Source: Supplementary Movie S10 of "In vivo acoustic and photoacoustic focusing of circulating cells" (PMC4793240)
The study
The authors test, in living anaesthetised mice, whether acoustic forces from ultrasound or from pulsed laser light (photoacoustic, PA: absorbed laser pulses generate acoustic waves) can act on cells moving in blood and lymph vessels.

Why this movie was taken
It is one of the in vivo PA tests on blood flow, probably in the ear of a nude mouse. It is a single-panel colour transmitted-light view without fluorescent markers; red is blood, by its natural absorption. Printed labels read "Laser off" and "Laser on"; white arrows appear with "Laser on" and presumably mark the irradiated site. The exact setup is unsure: the supplement links this movie to a single linear 532 nm beam (4.5 × 80 µm), no contrast agent, on 30–40 µm ear vessels; the main text cites the same number for two beams (671 and 820 nm) after intravenous gold nanoshells. No clock or scale bar is seen in the frames supplied; frame interval not stated.

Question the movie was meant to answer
Does the blood in the vessel change, at the irradiated site or elsewhere, when the laser is switched on or off, and if so how?

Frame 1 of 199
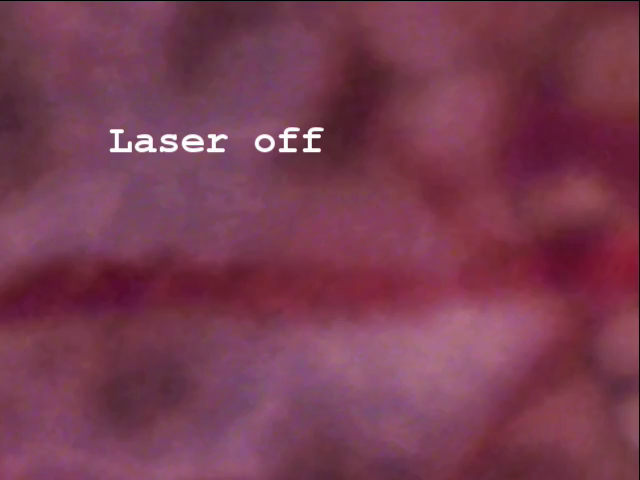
A small blood vessel, probably in the ear skin of a living mouse, is in its undisturbed baseline state, with the laser off. Haemoglobin in packed red cells absorbs the transmitted light, so the blood itself provides the contrast and the vessel appears as a continuous absorbing column. The column meets other blood-filled vessels at a junction, where a narrower branch slants away. Absorption is stronger in the segment far from the junction and weaker just before it, which could reflect differences in haematocrit, vessel depth or focus. The blurred dark patches around it are probably skin structures such as follicles or glands.

In vessels like this, a pressure gradient drives red cells through too fast and too densely packed to be resolved individually, and a thin endothelium, with or without contractile mural cells, lines the lumen. One still cannot show flow speed or direction, or whether this is an arteriole or a venule.

The experiment asks whether pulsed light, absorbed by haemoglobin or possibly by injected nanoshells, generates acoustic waves that push, slow or gather cells. Heating, clotting or vasoconstriction could also alter the column, so its present continuity, without any visible gap or local plug, is the reference for judging what follows.

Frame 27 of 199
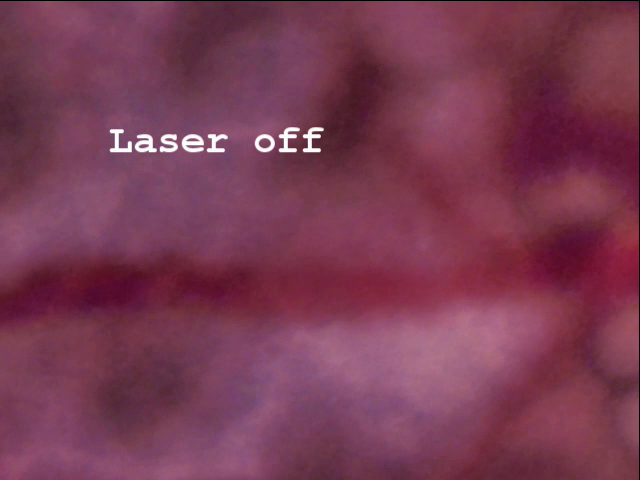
The vessel stays filled and open with the laser still off, so this stretch extends the baseline. Its width, the junction and the slanting branch hold steady, giving no sign of spontaneous constriction, dilation or a forming plug.

Within the column, haemoglobin absorption strengthens in the far segment and in a compact patch just beyond it, while the middle segment nearer the junction stays about as pale as before. The far segment therefore ends more distinctly, with a slightly paler band between it and the patch. Red cells probably travel here at uneven local density, as is common in small vessels where haematocrit varies from moment to moment, although improving image sharpness after the first frames may account for part of this.

The patch and the paler band mostly stay where they are, so flow direction and speed remain unknown. Local density therefore changes without the laser label, and a laser effect would have to be larger, localised, or clearly timed to switching.

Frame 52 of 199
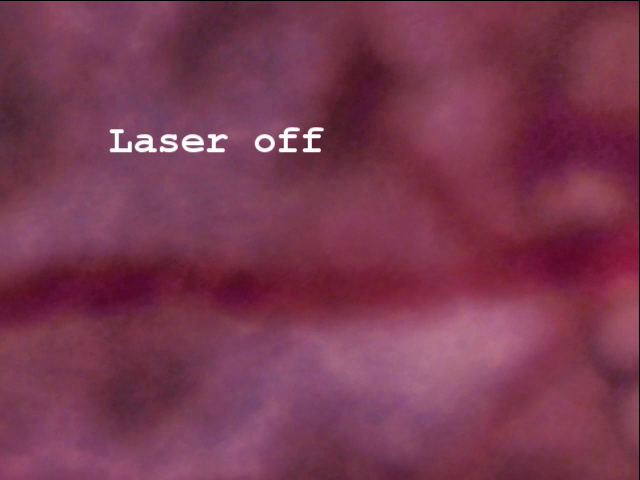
Red cells are redistributing through this small network with the laser still off, and here the dense blood appears to move. The compact, haemoglobin-rich patch beyond the far segment extends toward the junction: its leading edge advances by about one vessel width, and the middle segment ahead of it absorbs more strongly. The paler band behind it shifts the same way and sharpens into a lighter notch next to the far segment. At the junction, the dense patch lengthens along the vessel, and the slanting branch stands out more clearly while the branch on the opposite side fades somewhat.

The slow advance suggests net displacement of red cells from the far segment toward the junction, but it need not equal the speed of single cells, which are not resolved. Unequal, changing partition of red cells between branches is well known in microvessels and would probably explain the branch changes. The tissue does not drift, though a slight focus change could contribute in the branches.

The column stays continuous, with only slight narrowing at the notch and no plug. Local darkening alone would therefore not be evidence of a laser effect.

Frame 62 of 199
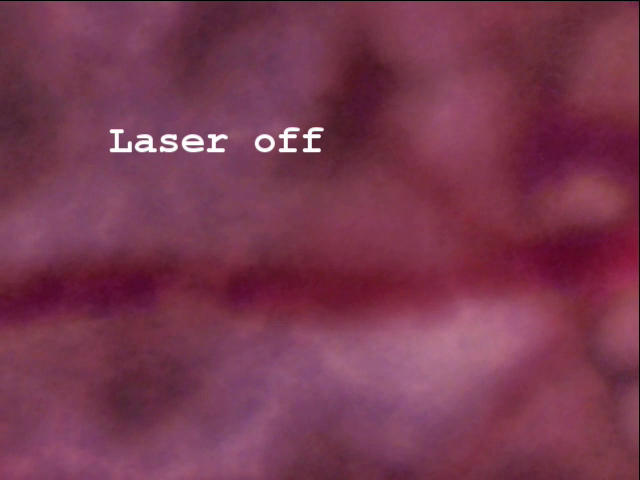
Red cells begin to clear from one spot in the vessel while the dense blood beside it lengthens toward the junction, still under the "off" label. The site keeps its absorption until about frame 57; from frame 58 it pales quickly, and the notch beside the far segment becomes a pale gap bridged only by faint haemoglobin absorption. The column necks as it thins: its absorbing width here falls by about a fifth, mainly because one flank retreats. The middle segment darkens steadily toward the junction, so the compact patch becomes the end of a longer dense stretch.

The far segment's end hardly moves while the dense edge on the junction side recedes, so cells are probably leaving toward the junction without being replaced from the far segment. A force acting at this spot, a local constriction or an obstruction could each cause that. Neighbouring tissue keeps its brightness, which makes a focus shift an unlikely explanation.

The earlier description of a continuous column now needs qualifying: a near-interruption starts before the label changes, so a gap under the laser would not by itself show a photoacoustic effect unless the label is late.

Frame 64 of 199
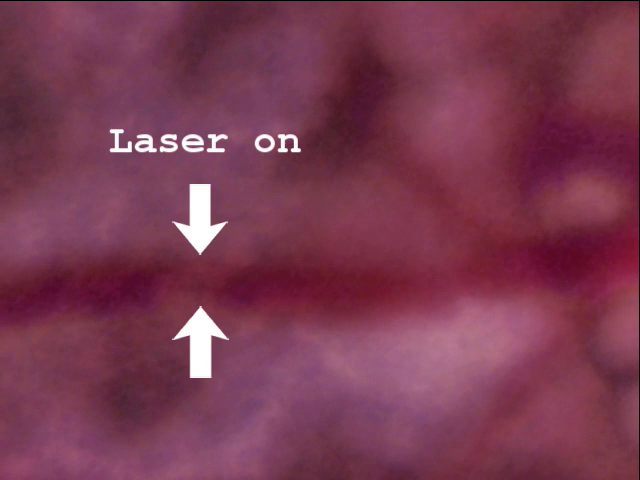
Red cells go on leaving the pale gap as the laser label switches on, with no visible change of pace at the switch. The arrows, which presumably mark the irradiated site, bracket the gap that was already there. Faint haemoglobin absorption still bridges it, slightly weaker than two frames earlier, and the dense blood on either side stays in place. The clearing had begun about six frames before the label.

If haemoglobin or nanoshells are absorbing the pulses, local heating and expansion would launch pressure waves that cross a vessel this small in tens of nanoseconds. Shifting cells against flow and drag would probably take many pulses, so an abrupt change in the first labelled frame is not required.

The match between gap and target suggests the two may be linked despite the order. The label may lag the true onset, earlier irradiation may have altered this spot, or the authors may have aimed at an existing pale site. The useful test now is whether the gap widens, fills or gathers cells from here.

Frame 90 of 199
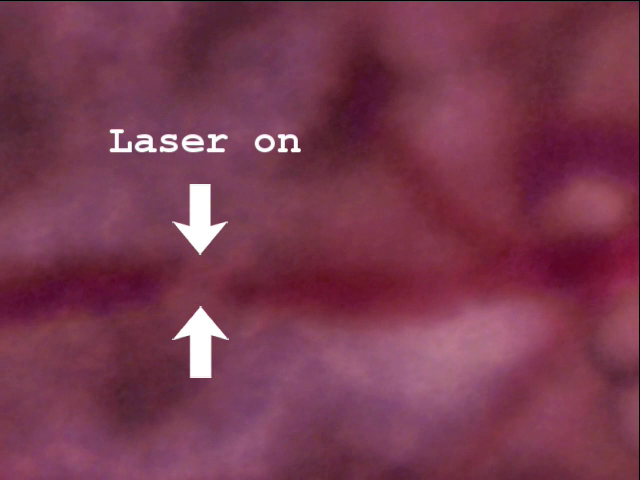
Red cells are now nearly absent from the irradiated site: the faint haemoglobin bridge thins progressively until the gap looks almost as pale as the surrounding tissue. The clearing also spreads along the vessel on one side: the dense blood toward the junction withdraws by more than one vessel width, leaving a thinned, tapering stretch, while the far segment keeps an abrupt end. Neither side clearly darkens, so there is no sign that the displaced cells pile up at the edges.

Photoacoustic pressure or heat-driven fluid motion could be clearing cells from the beam. Interrupted inflow from the far segment, with the remaining blood draining toward the junction, would explain the one-sided retreat; a local constriction, or a clear obstruction such as platelets or a bubble, could cause that too, since the wall is not resolved. Because the gap was already widening under the "off" label, this clearing supports a laser effect without proving one.

The slanting branch, faint near the junction at first, regains absorption from its outer part toward the junction. Red cells may be refilling it in that direction, perhaps through rerouted flow, but it also fluctuated before irradiation.

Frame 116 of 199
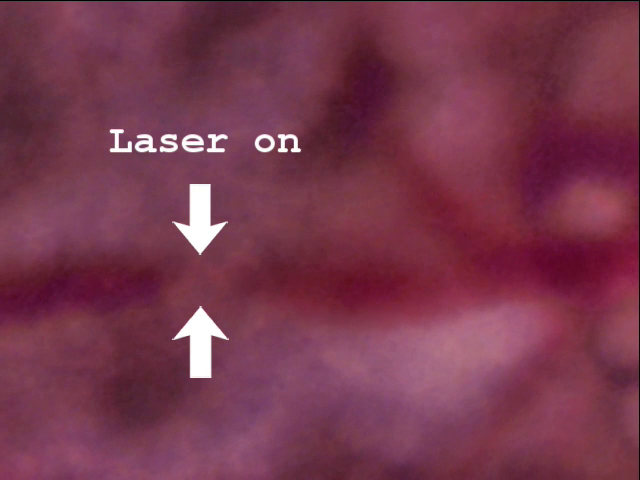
The slanting branch now fills with red cells all the way to the junction, while the irradiated site stays almost free of them. Haemoglobin absorption rises most in the branch's junction half, so the branch joins the dense junction blood, whereas tissue beside it changes little. The dense patch at the junction also extends toward the middle segment late in the interval.

On the junction side of the gap, blood continues to thin, and the densest part of the middle segment now lies farther from the arrows, nearer the junction. The far segment keeps its abrupt end in place. Pressure waves spreading evenly from the beam would be expected to clear both sides alike, so this asymmetry suggests that residual flow toward the junction, or cells held static in the far segment, also shapes the gap. A constriction or obstruction remains possible.

Branch filling while the main vessel is interrupted fits rerouting of blood through the junction, although no moving cells show flow direction and the branch had begun to darken before the laser label. Still no cells visibly accumulate at the gap's edges, giving no support for trapping at this site.

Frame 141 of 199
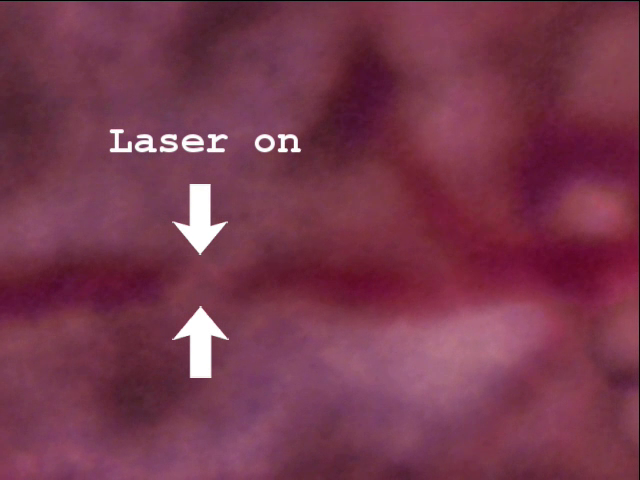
The blood column in the middle segment becomes narrower while the gap at the irradiated site holds, almost free of red cells. Between about frames 121 and 131 one flank of the column, facing the pale tissue, withdraws, so the absorbing width falls by about a fifth and what remains is a dense, curved strand tapering toward the gap. The opposite flank and the surrounding tissue stay in place, so this is not drift. Part of the wall may be contracting, or red cells may have left one side of a poorly supplied lumen, leaving plasma; without a visible wall these cannot be separated.

The thinned edge next to the gap regains only a little haemoglobin absorption. The far segment still ends at the gap but looks slightly less dense, which weakens the idea that its cells are simply held static.

A gap that persists while its neighbours vary suggests a local cause: continuing photoacoustic or thermal displacement balanced against returning cells, or a constriction or obstruction that excludes them. The junction and slanting branch stay filled. Switching the laser off would help separate these: prompt refilling would favour displacement, persistence a lasting blockage or spasm.

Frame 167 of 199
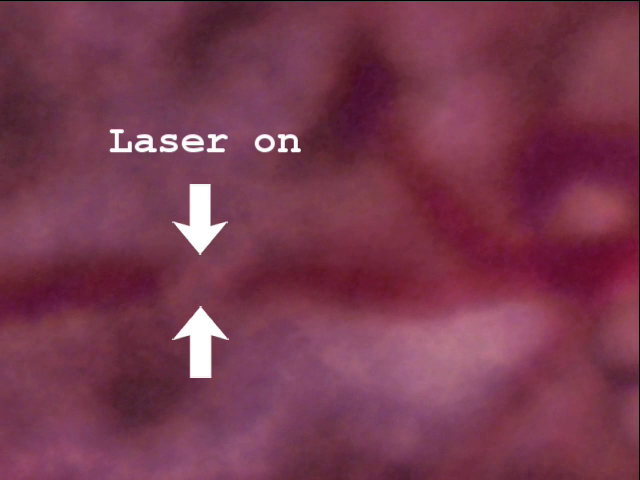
The irradiated site still excludes red cells while the laser stays on, and the blood between it and the junction thins further. The gap remains nearly free of haemoglobin absorption without clearly growing. The middle segment stays narrowed along one flank, loses its densest patch and becomes paler toward the junction, and the far segment pales slightly too. The slanting branch fills most strongly around mid-interval and joins the junction vessel as one continuous column, then partly fades in its middle but stays well filled near the junction.

If the gap blocks or strongly resists flow, the middle segment would be a poorly perfused dead end, and blood would pass mainly between the branch and the junction vessel. The narrow, paling middle segment beside a filled branch fits that picture, but density swings also occurred before irradiation, and no moving cells show the flow direction. The paling middle segment also gives no sign of cells packing against the gap. Sustained displacement, constriction and obstruction still cannot be separated while the laser is on.

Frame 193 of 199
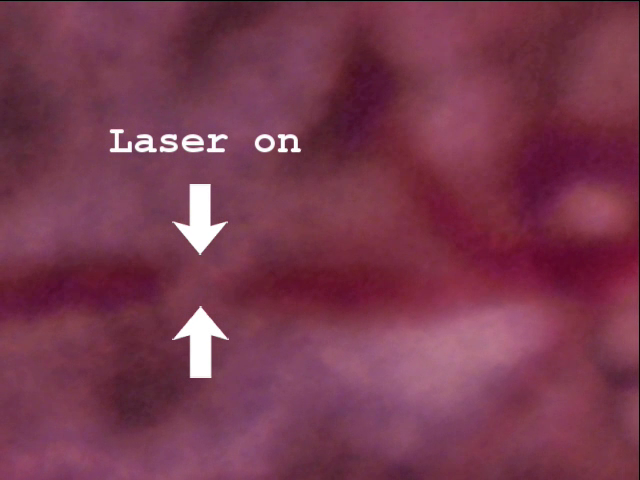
The irradiated site continues to exclude red cells under the laser, with its narrow gap neither refilling nor clearly widening, while blood on the junction side becomes both denser and wider again. Until about frame 181 the middle segment keeps its narrowed shape; then its lost flank refills over roughly ten frames, returning the column to about the width it had early in irradiation. The stretch right beside the gap stays thin, so the dense blood stops short of the arrows.

If the gap blocks passage, those cells probably came from the junction, perhaps by slow to-and-fro exchange. The recovery shows the earlier narrowing was reversible with the laser label still on, as expected if the lumen was incompletely filled or the wall briefly contracted, and it argues against a permanent closure of this segment.

The denser stretch could be cells slowing near the gap, but the far segment does not clearly darken to match, and similar swings occurred before irradiation. The slanting branch remains well filled near the junction, so rerouting stays possible. The stable gap amid shifting blood still points to a local cause, but without a laser-off period after irradiation, reversible displacement cannot be told from constriction or obstruction.

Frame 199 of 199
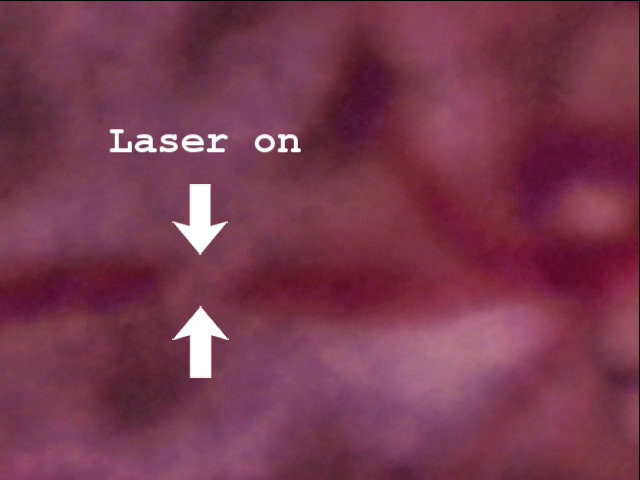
The vessel does not visibly change over these last few frames: the irradiated site still excludes red cells, and blood still ends on both sides of it. Small density changes in the far segment, slanting branch and junction are no larger than the flicker between frames. The dense stretch on the junction side neither advances into the gap nor clearly thickens, so there is still no sign of progressive trapping.

The movie ends with the laser on, so refilling after switch-off, the best test of reversibility, is not shown. Overall, a gap that began forming under the "off" label became nearly complete during irradiation and then persisted, while the middle segment thinned, narrowed and recovered, and the slanting branch filled and stayed filled. That favours a local interruption at the beam, with blood possibly rerouted around it. Photoacoustic or photothermal displacement, constriction or a clear obstruction could each maintain the gap, and the early onset leaves the laser's causal role unproven.

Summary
A small vessel, probably in mouse ear skin, carries red cells whose haemoglobin absorbs the light, so absorption reports where blood is, not the speed of single cells. At frame 1, laser off, red cells fill the vessel continuously up to a branching junction. Between frames 27 and 52 a dense patch advances toward the junction by about one vessel width, with a paler notch behind it. From frame 58 the notch site clears, the column necking from one flank. The laser label appears at frame 64, with arrows bracketing this gap, and the clearing continues at the same pace. By frame 90 red cells are nearly absent there, and dense blood on the junction side has withdrawn by more than a vessel width. The gap persists to frame 199. The slanting branch fills, most strongly near the junction by frame 116, and stays filled. The middle segment narrows along one flank (about frames 121–131) and widens again after about frame 181. Photoacoustic or photothermal displacement, constriction, or a clear obstruction could each maintain the gap, because neither the wall nor individual cells are resolved.

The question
Partly. The blood does change at the irradiated site: it is nearly free of red cells by frame 90 and stays so through frame 199. But about a third of the clearing is done when the label changes, having begun six frames earlier with no change of pace at the switch, so laser causation is unproven unless the label lags true onset. Elsewhere, the slanting branch becomes lastingly fuller, mostly after the gap forms, which fits rerouting around a blocked segment but had begun slightly before the label. The authors title the movie blood stopping; an interrupted column fits that, but flow itself is not measurable here. There is no clear trapping. It ends with the laser on, so the response to switch-off is not tested.

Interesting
First, the gap precedes the laser label. In the companion ultrasound-stopping movie (S8), paling of the vessel appears together with its label, so early onset is not simply how these movies look. It could reflect earlier irradiation, a natural constriction, or a late label. I am confident of the order shown, not of the cause. Synchronised recording of pulses, with sham irradiation, would test it.

Second, clearing is one-sided: the column necks from one flank, then blood withdraws toward the junction while the far segment keeps its end, with no lasting packing at either edge. Interrupted supply from the far segment would explain this better than a symmetric push, but I have low confidence in what interrupts it. Laser coagulation and changes in vessel size are known in other vessels, with arterioles closing more readily than venules in chick membrane (PMC9120470). A fluorescent plasma tracer would show whether the lumen stays open, wall and platelet labels would reveal spasm or clot, and switch-off would test reversibility.

Third, the network's filling changes: the slanting branch and the curved, probably vascular structure beside the junction absorb more strongly late in the movie, whereas the opposite branch had already faded by frame 52. Raised resistance at the gap might redirect blood. I am confident of the branch filling, unsure of its cause. High-speed tracking of labelled red cells through repeated on–off cycles would test it.

